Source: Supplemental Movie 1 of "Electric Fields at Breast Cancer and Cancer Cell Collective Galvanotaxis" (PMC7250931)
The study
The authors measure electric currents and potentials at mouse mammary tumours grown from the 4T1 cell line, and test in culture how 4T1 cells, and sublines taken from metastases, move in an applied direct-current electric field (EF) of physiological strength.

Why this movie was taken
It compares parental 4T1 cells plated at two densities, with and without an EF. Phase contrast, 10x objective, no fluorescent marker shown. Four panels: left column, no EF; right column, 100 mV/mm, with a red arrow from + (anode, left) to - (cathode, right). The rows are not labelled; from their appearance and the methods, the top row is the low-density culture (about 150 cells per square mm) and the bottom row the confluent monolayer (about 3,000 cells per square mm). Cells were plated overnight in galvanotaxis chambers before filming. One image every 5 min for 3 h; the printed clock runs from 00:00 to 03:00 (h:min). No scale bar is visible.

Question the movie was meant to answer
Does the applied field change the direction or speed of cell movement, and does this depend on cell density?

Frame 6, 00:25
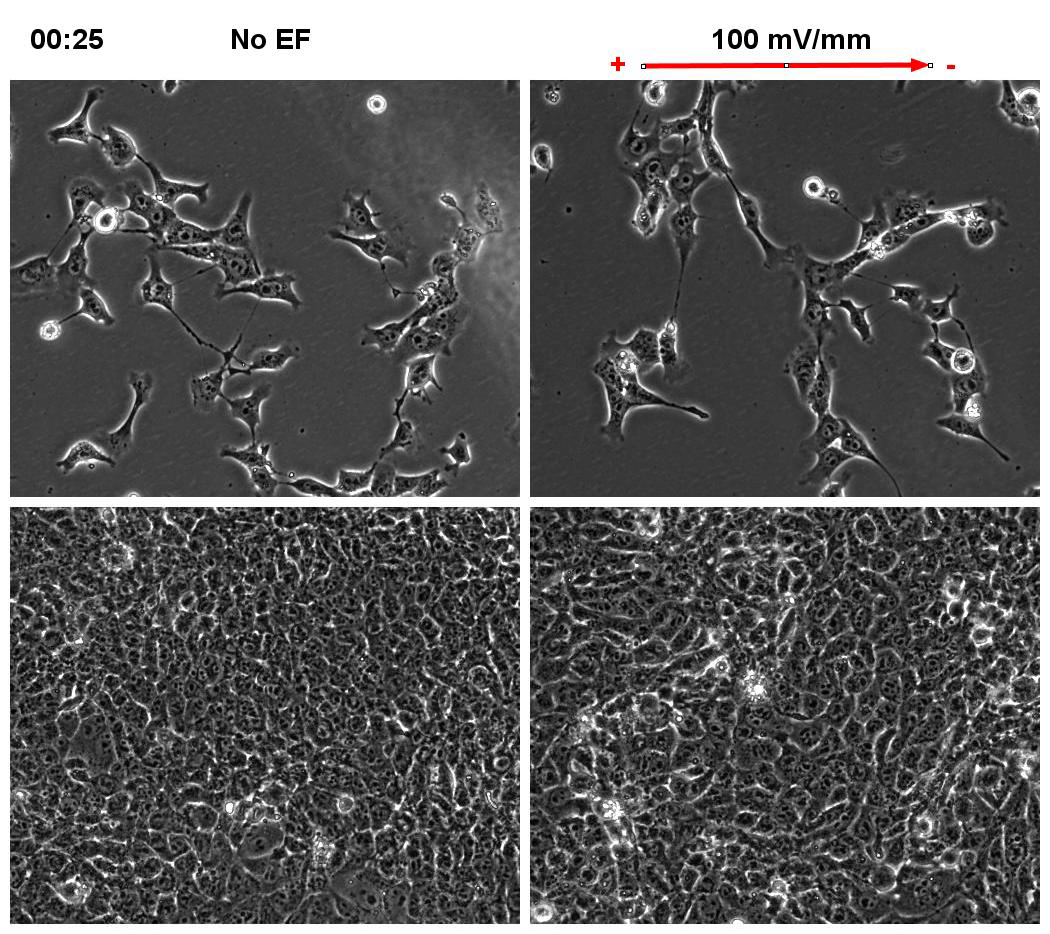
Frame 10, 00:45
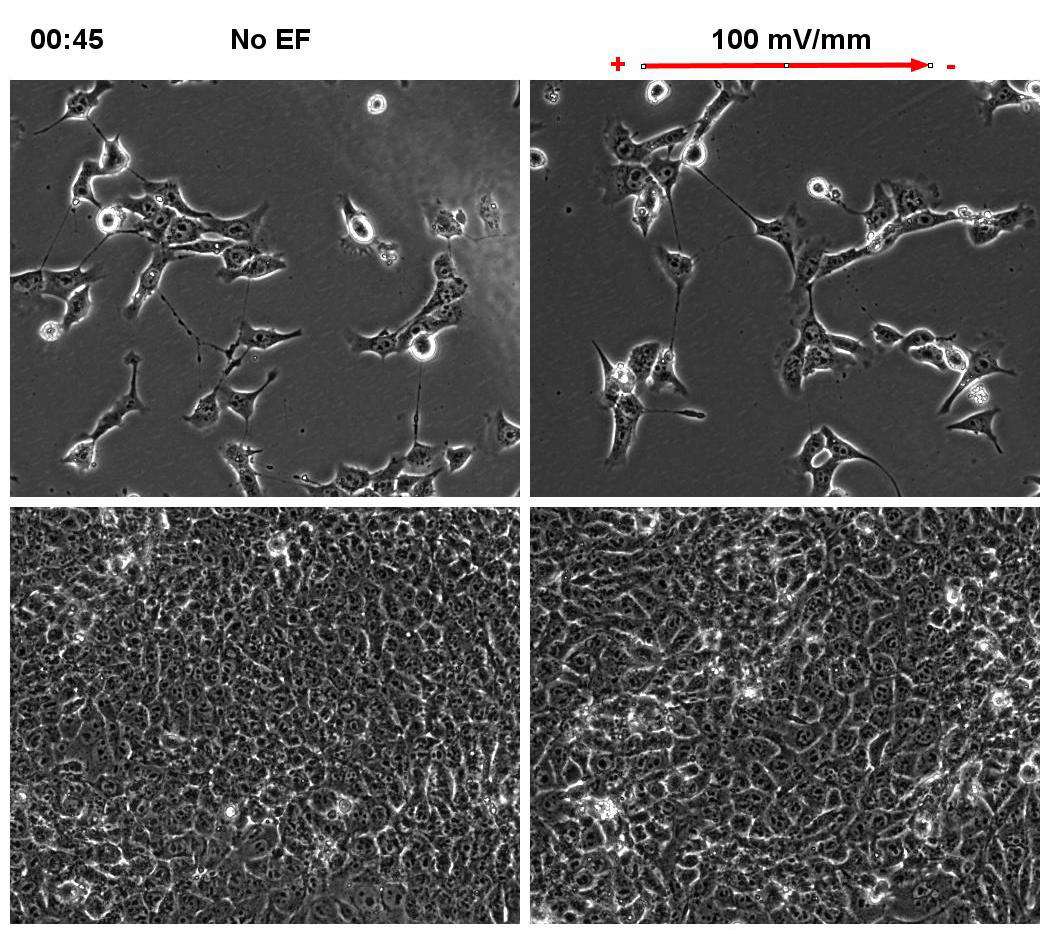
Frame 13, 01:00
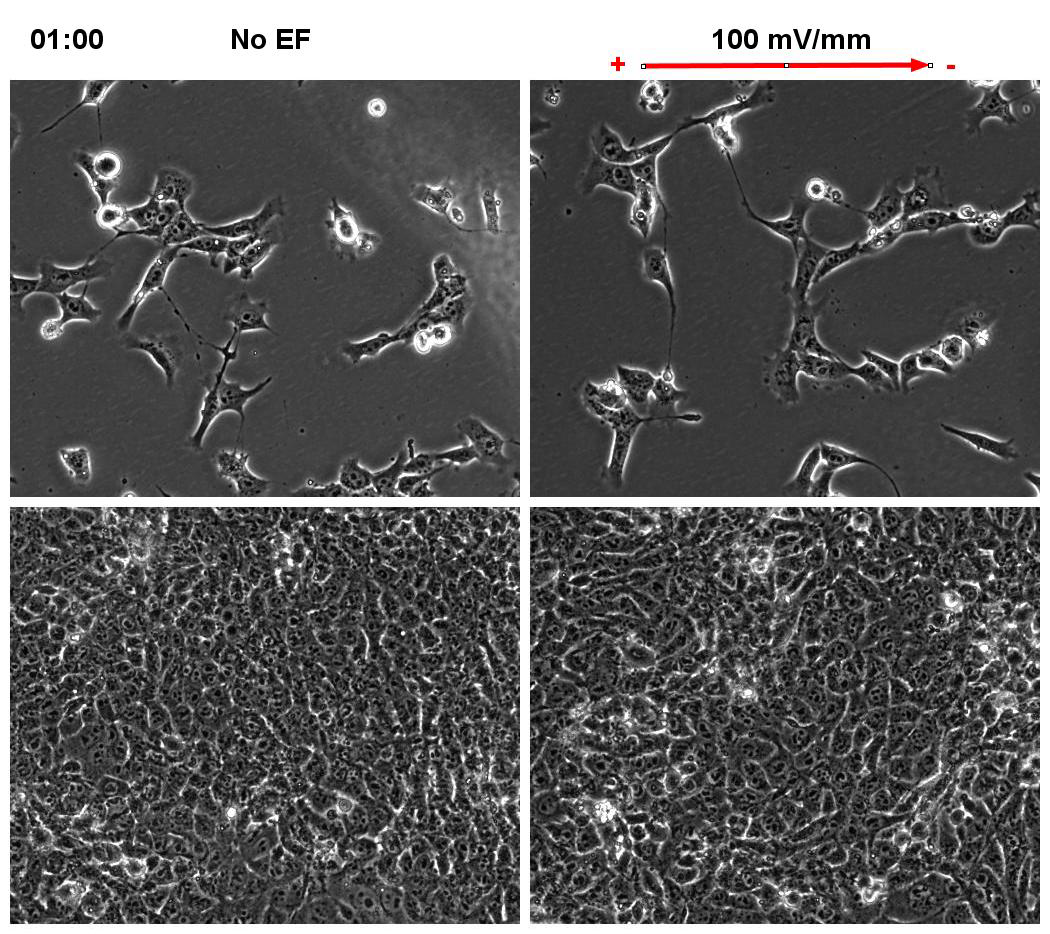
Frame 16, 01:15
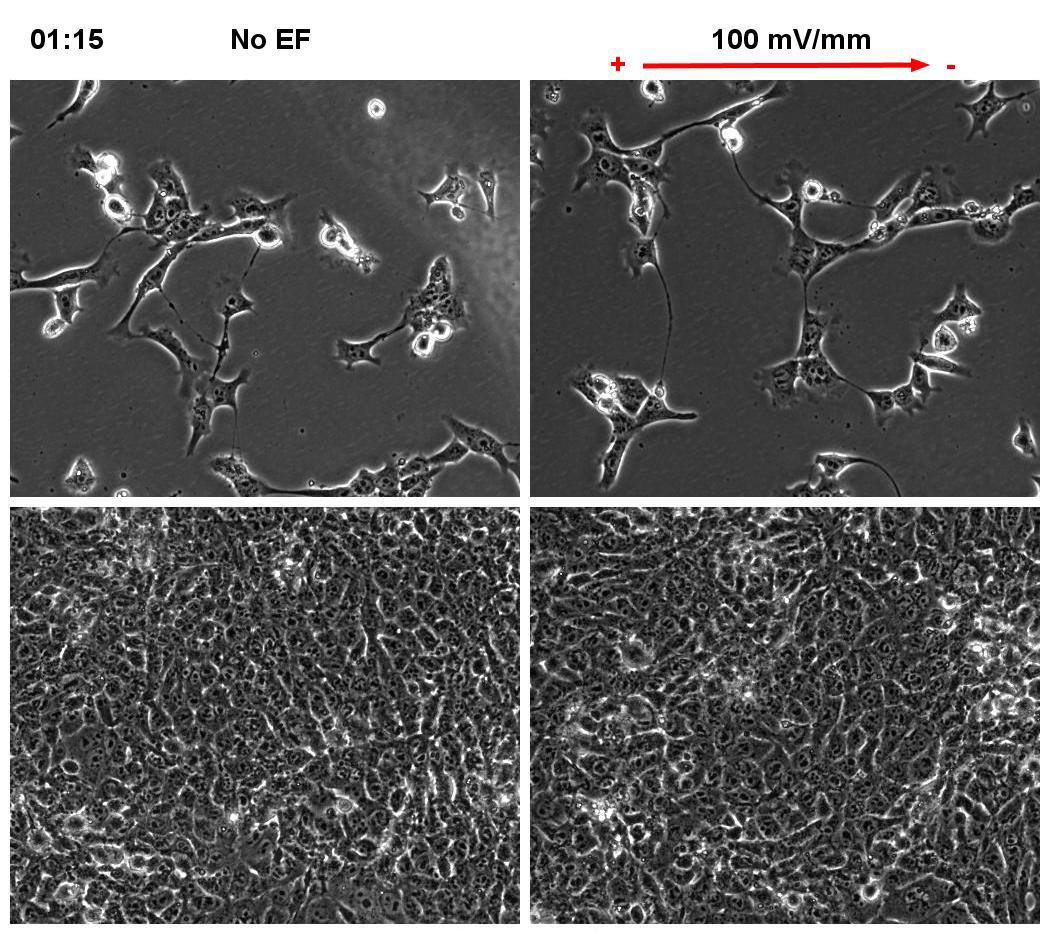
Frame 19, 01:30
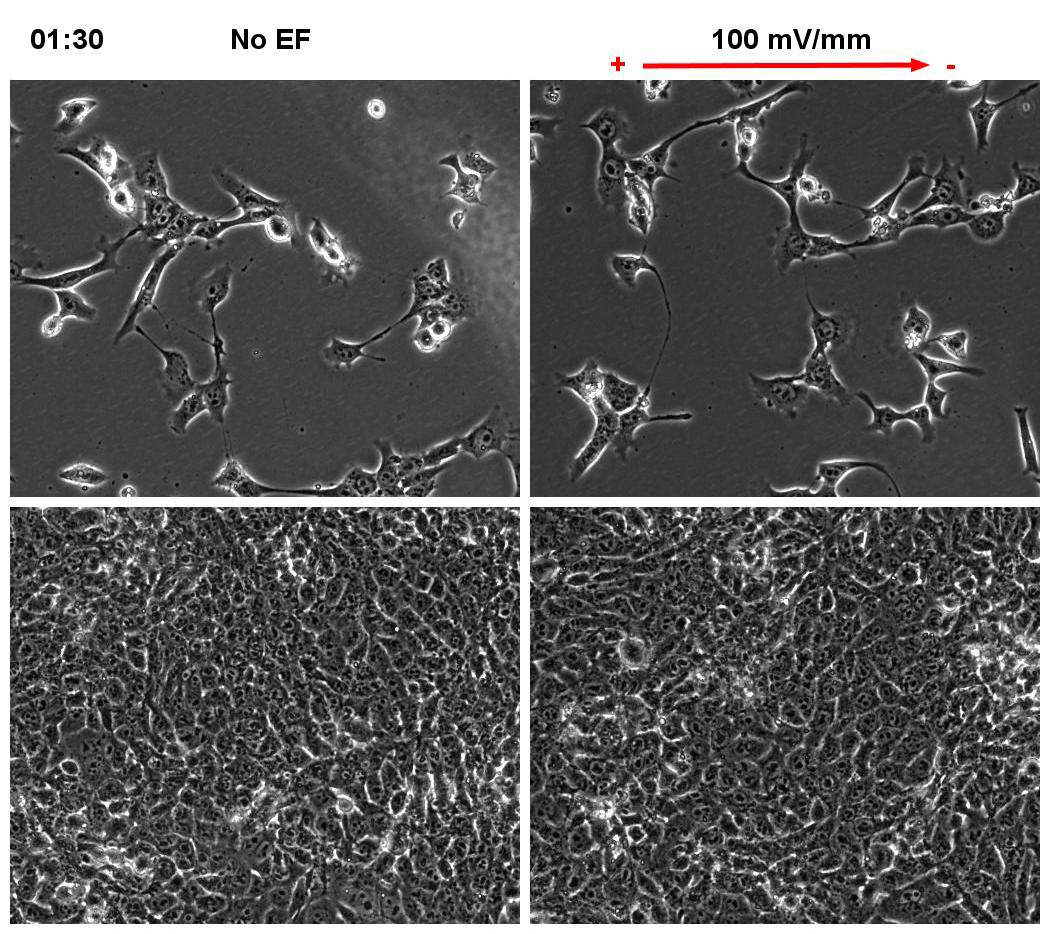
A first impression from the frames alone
Confluent 4T1 cells migrate together toward the anode, while sparse cells at the same field strength show no common heading. Seen: from about 00:10 the field-exposed sheet creeps anodally. It covers typically a little over one cell width by 03:00, with neighbours kept, while the control sheet shows almost no net shift along this axis. Sparse cells in the field move vigorously in mixed directions. Regional differences in the sheet's travel argue against pure stage drift. Established: electro-osmotic flow over a negatively charged substrate normally runs toward the cathode, so being carried by that flow would not easily give anodal motion. Inference: density changes whether the cells can read or act on a weak electrical cue.

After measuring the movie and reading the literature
Crowded tumour cells follow an electric field together
In a weak electric field, one packed sheet of mouse breast tumour cells drifts together toward the positive electrode while scattered cells show no reliable common heading; this is the main culture result of the source paper, already known in other epithelial cells.

What could not be tested comes first. This movie has one view per condition, no field reversal, no flow-only control, no visible floor under the sheet, and only two densities. It can show that the sheet moves; it cannot show why density matters.

The movement is real. In the confluent culture at 100 mV/mm, 20 of 20 image regions and 459 of 459 long trajectories end nearer the anode; in the control sheet 9 of 20 regions do. The mean shift is about 31 px leftward in three hours, against 1 px rightward in the control, roughly one to one and a half cell widths. Neighbouring image patches stay neighbours: 711 of 746 pairs. Kymographs show the same by eye.

It behaves like a cell response. It is small for the first two intervals and reaches a plateau after 40-50 minutes. Floor specks in the sparse field panel move at most half a pixel along this axis (3 of 3), although the floor under the sheet itself is hidden. Both confluent sheets also slide 10-13 px downward, off the field axis; the specks do not explain this and it is left unresolved. Electro-osmotic carriage is unlikely on established grounds but was not tested.

Sparse cells move further, in mixed directions. Their mean directedness with the field is -0.27, interval -0.55 to 0.05, with 66 of 95 trajectories leftward. That leans anodal, so a weak bias is not excluded by this view; the authors' replicated averages lie near zero.

None of this is new. The paper's abstract and Results state it, Fig 3 plots it, and Fig 4 extends it to sublines and field strengths. The nearest earlier paper that I opened, a 2015 review from the same laboratory, describes the same contrast in MDCK cells and stronger monolayer responses in other epithelial types. HaCaT sheets also go to the anode at 100 mV/mm. The reader's inference that density changes whether cells can use the cue matches the authors' reading, but contact, crowding and slower random motion are not separated. E-cadherin is only proposed.

One lead remains. Local speed falls in 20 of 20 control regions but in only 11 of 20 field regions. Yet movement left after removing the common shift declines in both sheets, match quality changed only in the control, the paper reports no speed effect, and HaCaT sheets are already known to speed up. I give it about one chance in ten.

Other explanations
1) Stage drift (<3%). For: floor under the sheet hidden. Against: floor specks in the sparse field panel move at most 0.5 px in x; the sheet's shift starts gradually and differs between regions, -19.6 to -52.1 px. The 10-13 px downward shift of both confluent panels is opposite to the 1-2 px upward movement of the specks, so it is not explained by those specks; its cause is unresolved.
2) Electro-osmotic drag (<3%). For: none seen. Against: such flow normally runs to the cathode (established knowledge; not tested here).
3) Pre-existing sheet flow, for example from the stencil edge (about 3%). For: single patch; off-axis movement is present in both sheets. Against: little x motion in the first two steps and three replicates in the paper.
4) Sparse cells respond weakly and are under-sampled (about 15%). For: cos -0.27, 69% leftward. Against: the paper's low-density averages are near zero, with only weakly negative values in several groups at 100-200 mV/mm.

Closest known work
PMC7250931 (opened; source paper): same result, same movie.
PMC4994501 (opened passages; 2015 review, same laboratory) is the nearest earlier paper: MDCK monolayers go to the anode while isolated cells move randomly at 200 mV/mm, and monolayers of NRK, bovine corneal and monkey tracheal cells respond better. Differs in cell type and field strength. It reproduces a 2012 CMLS paper that I did not find or open.
PMC7753989 (opened passages): HaCaT sheets go to the anode at 100 mV/mm, neighbours kept, response at 30 min, speed increased; does not test density in the passages read.
PMC10925272 (opened passages): regional velocity differences in electrotaxing MDCK sheets, mainly edges versus bulk.
PMC8307614 (abstract opening only): strongly adherent skin sheets resist electrotaxis.
Left as new in the reported finding: nothing beyond its 4T1 setting, which the source paper itself reports.

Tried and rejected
Jitter correlation between panels as proof of a shared stage: weak (0.15 in y between confluent panels), not used. Frame-by-frame blank-floor drift had y jumps of up to 2.7 px and could have been camera pattern; replaced by discrete specks compared with frame 1, and the camera-pattern worry was not borne out. Some of the 6 control specks wander by 2-4 px and are poor marks. Hidden floor pattern in the field sheet: none found. Absolute scale not adopted (no scale bar). The earlier quoted regional range of 5-58 px came from single windows and is noisy (control windows span -13 to +19); the 20-region values replace it. Sparse trajectories sample cells repeatedly and may jump, so only block intervals are relied on. Searches did not return the original MDCK or MCF-10A papers, or a graded-density breast cancer study.

